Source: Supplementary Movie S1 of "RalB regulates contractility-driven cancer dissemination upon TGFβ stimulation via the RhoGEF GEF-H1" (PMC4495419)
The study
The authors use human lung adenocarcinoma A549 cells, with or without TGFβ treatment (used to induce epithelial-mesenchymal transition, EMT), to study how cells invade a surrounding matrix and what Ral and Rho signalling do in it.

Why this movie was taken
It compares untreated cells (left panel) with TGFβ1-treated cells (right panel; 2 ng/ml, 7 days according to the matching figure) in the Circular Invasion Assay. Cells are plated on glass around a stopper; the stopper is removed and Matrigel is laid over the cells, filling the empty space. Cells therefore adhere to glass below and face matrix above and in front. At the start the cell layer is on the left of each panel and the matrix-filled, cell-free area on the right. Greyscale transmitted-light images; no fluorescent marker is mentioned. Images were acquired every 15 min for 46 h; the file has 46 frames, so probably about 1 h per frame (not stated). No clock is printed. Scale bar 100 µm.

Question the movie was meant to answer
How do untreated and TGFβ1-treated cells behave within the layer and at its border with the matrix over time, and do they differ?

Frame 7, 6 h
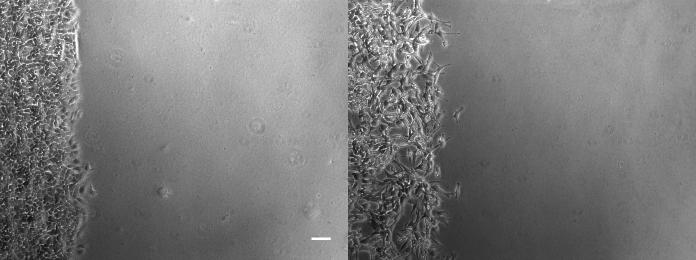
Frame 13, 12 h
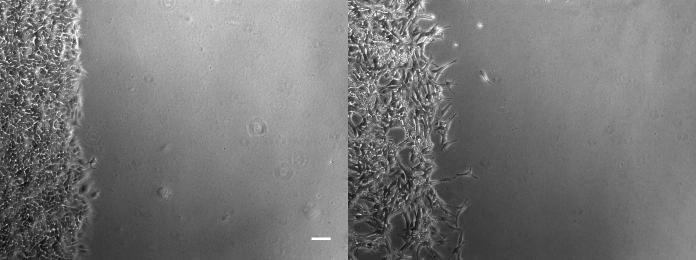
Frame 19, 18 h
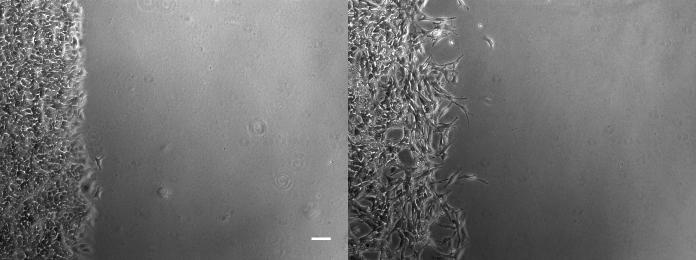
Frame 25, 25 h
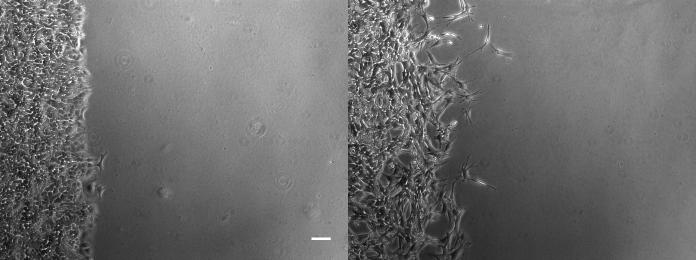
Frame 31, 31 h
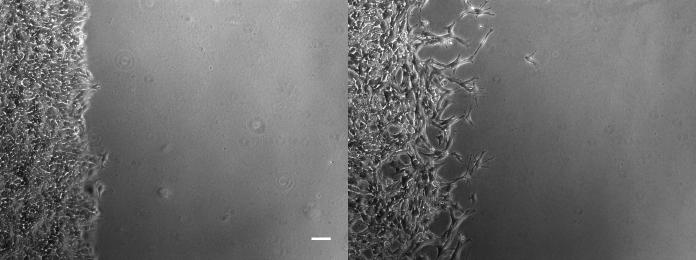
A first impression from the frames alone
The dense treated layer retreats locally while its cells invade. Seen: near the top of the treated border the edge of the continuous cell mass starts close to the stopper line. From about 5-12 h it sinks inward as a smooth concave bay. Later it lies roughly 70-100 µm (read by eye) behind its starting position, while spindles and free cells lie far ahead. Along the middle border the dense edge barely advances. The untreated sheet edge moves forward about 100 µm in the same time. The notes describe concave edges and escape but not net retreat of the bulk. Inference: EMT here may uncouple the leading cells from the tissue, so the layer behaves like a film that dewets (net contraction, weaker spreading) while a few cells leave. Distance reached by the farthest cell would then overstate population advance. A simpler alternative is that cells vacate this zone by moving out and are not replaced.

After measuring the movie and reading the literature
Treated cell layer locally recedes as cells leave
In the one field of TGFβ-treated lung cancer cells that could be tested, about 100 µm of the packed layer's border ended 70-90 µm behind its start, and the layer behind it showed no backward flow large enough to explain this, so cells leaving without being replaced is the likelier but unproven cause.

What is missing comes first: no cells were tracked out of the bay, and no independent movie shows a comparable border. The retreat is seen; its cause is inferred.

After EMT, cells leave the packed layer one by one. Does the layer also pull back, as a dewetting film would? In the one treated field, about 100 µm of border at the top of the frame ends 70-90 µm behind its start under all eight mask settings, with drift under one pixel. Of two bays, only this one recedes clearly; the second gives 0-35 µm. The timing differs from the first reading: shallow notches at 5-12 h, main step at about frames 26-39. By local cell cover, the treated edge advances about 20 µm on average and 4 of 11 blocks recede, some because holes open inside the layer. The untreated edge advances about 100 µm and 0 of 11 recede. In this field, then, escaping cells are a poor guide to bulk advance.

Bulk dewetting as the main cause is not supported. While the bay opens at roughly 5 µm/h, the layer behind moves at -0.08 µm/h (90% interval -0.60 to +0.43), and nearer the rim at -0.43 (-1.32 to +0.36). The measure recovers an imposed shift and the untreated advance. The frames show an arched cell and bridging material merging into a strand or clearing, after which the opening joins the outside. Emptying without refilling is the simplest account, at about 60%.

Several measurements speak against a pure emptying account. The layer behind the bay flows inward at about 1 µm/h in the first 24 frames, enough for the early 20-28 µm loss. The rest of the treated layer drifts back at about 0.35 µm/h. The 75%-cover edge retreats about 30 µm after frame 21. With ROCK inhibited the dense edge advances more (median 128-167 µm), but 1 of 11 blocks recedes there too and the field starts differently. Edge tension in the outermost cells, about 20%, is untested.

The Movie S4 control is the same recording. Stills of two other control fields show a dense edge near its start.

The paper describes detaching cells, and Fig 1B shows the bay uncommented, with two panels apparently exchanged by eye. The nearest opened work is hole opening and dewetting in smooth muscle sheets. This is a modest single-field case; nuclear tracking across several fields would settle it.

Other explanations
1) Dewetting / net contraction of the bulk layer as main cause (about 17%). For: a slow backward bias across the rest of the treated layer (about -0.35 µm/h [-0.5, -0.15], about 12 µm in 35 h), opposite to untreated; the significant early flow behind the bay; the 75%-cover dense edge moves back about 30 µm after frame 21; greater dense-edge advance with ROCK inhibited (median +128 to +167 µm). Against: bias is not greater at the bay, no matching flow when the bay opens, and the Y27632 layer also has openings and 1 of 11 receding blocks (-94 to -117 µm). That comparison is n=1 with a different start.
2) Tension in the outer one or two cells of the rim, combined with emptying (about 20%). For: concave shape, rim cells aligned with it. Untested: the rim is too thin for image correlation, and no force or myosin signal exists here.
3) Stage drift, focus, threshold or halo (about 3%). Against: checks.
4) Cell death. A few small bright, almost immobile bodies sit in the bay; a contribution of a few cells is not excluded. Counted within emptying.

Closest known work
Nearest opened: PMC10008632 (passages). Smooth muscle cell sheets on glass open contractility-driven holes and retract, modelled as fracture then active dewetting. Same: contractile elongated cells, concave openings. Differs: there a tissue velocity field is shown and opening phases last 5-10 min; here opening takes hours and no matching flow is seen. It cites Douezan & Brochard-Wyart 2012 (Dewetting of cellular monolayers) and Pérez-González 2019 (Active wetting of epithelial tissues); neither was opened. Abstracts only: PMC8786814 (theory of traction versus contractility), PMC6110746 (followers and leaders at a margin), PMC13404738 (partial EMT and Rho kinase inhibition in gap closure). Left as new: only the description, in one field, of a TGFβ-treated A549 edge receding locally while single cells escape ahead. My searches found no such report.

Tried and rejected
Outer-envelope segmentation jumps across cell bridges and hides the bay; replaced by first-gap and block-cover measures. Bright-spot density showed no clear thinning or packing behind the bay and is not a nuclear count. Movie S4 control rejected as a replicate because it is the same recording. Bay-specific inward flow: found early (frames 0-24, about 1 µm/h), not found during the main opening. Not run: single-cell tracking in the bay, measurement of Movie S2, numerical check of the Fig 1B panel exchange (figure not available in the sandbox).

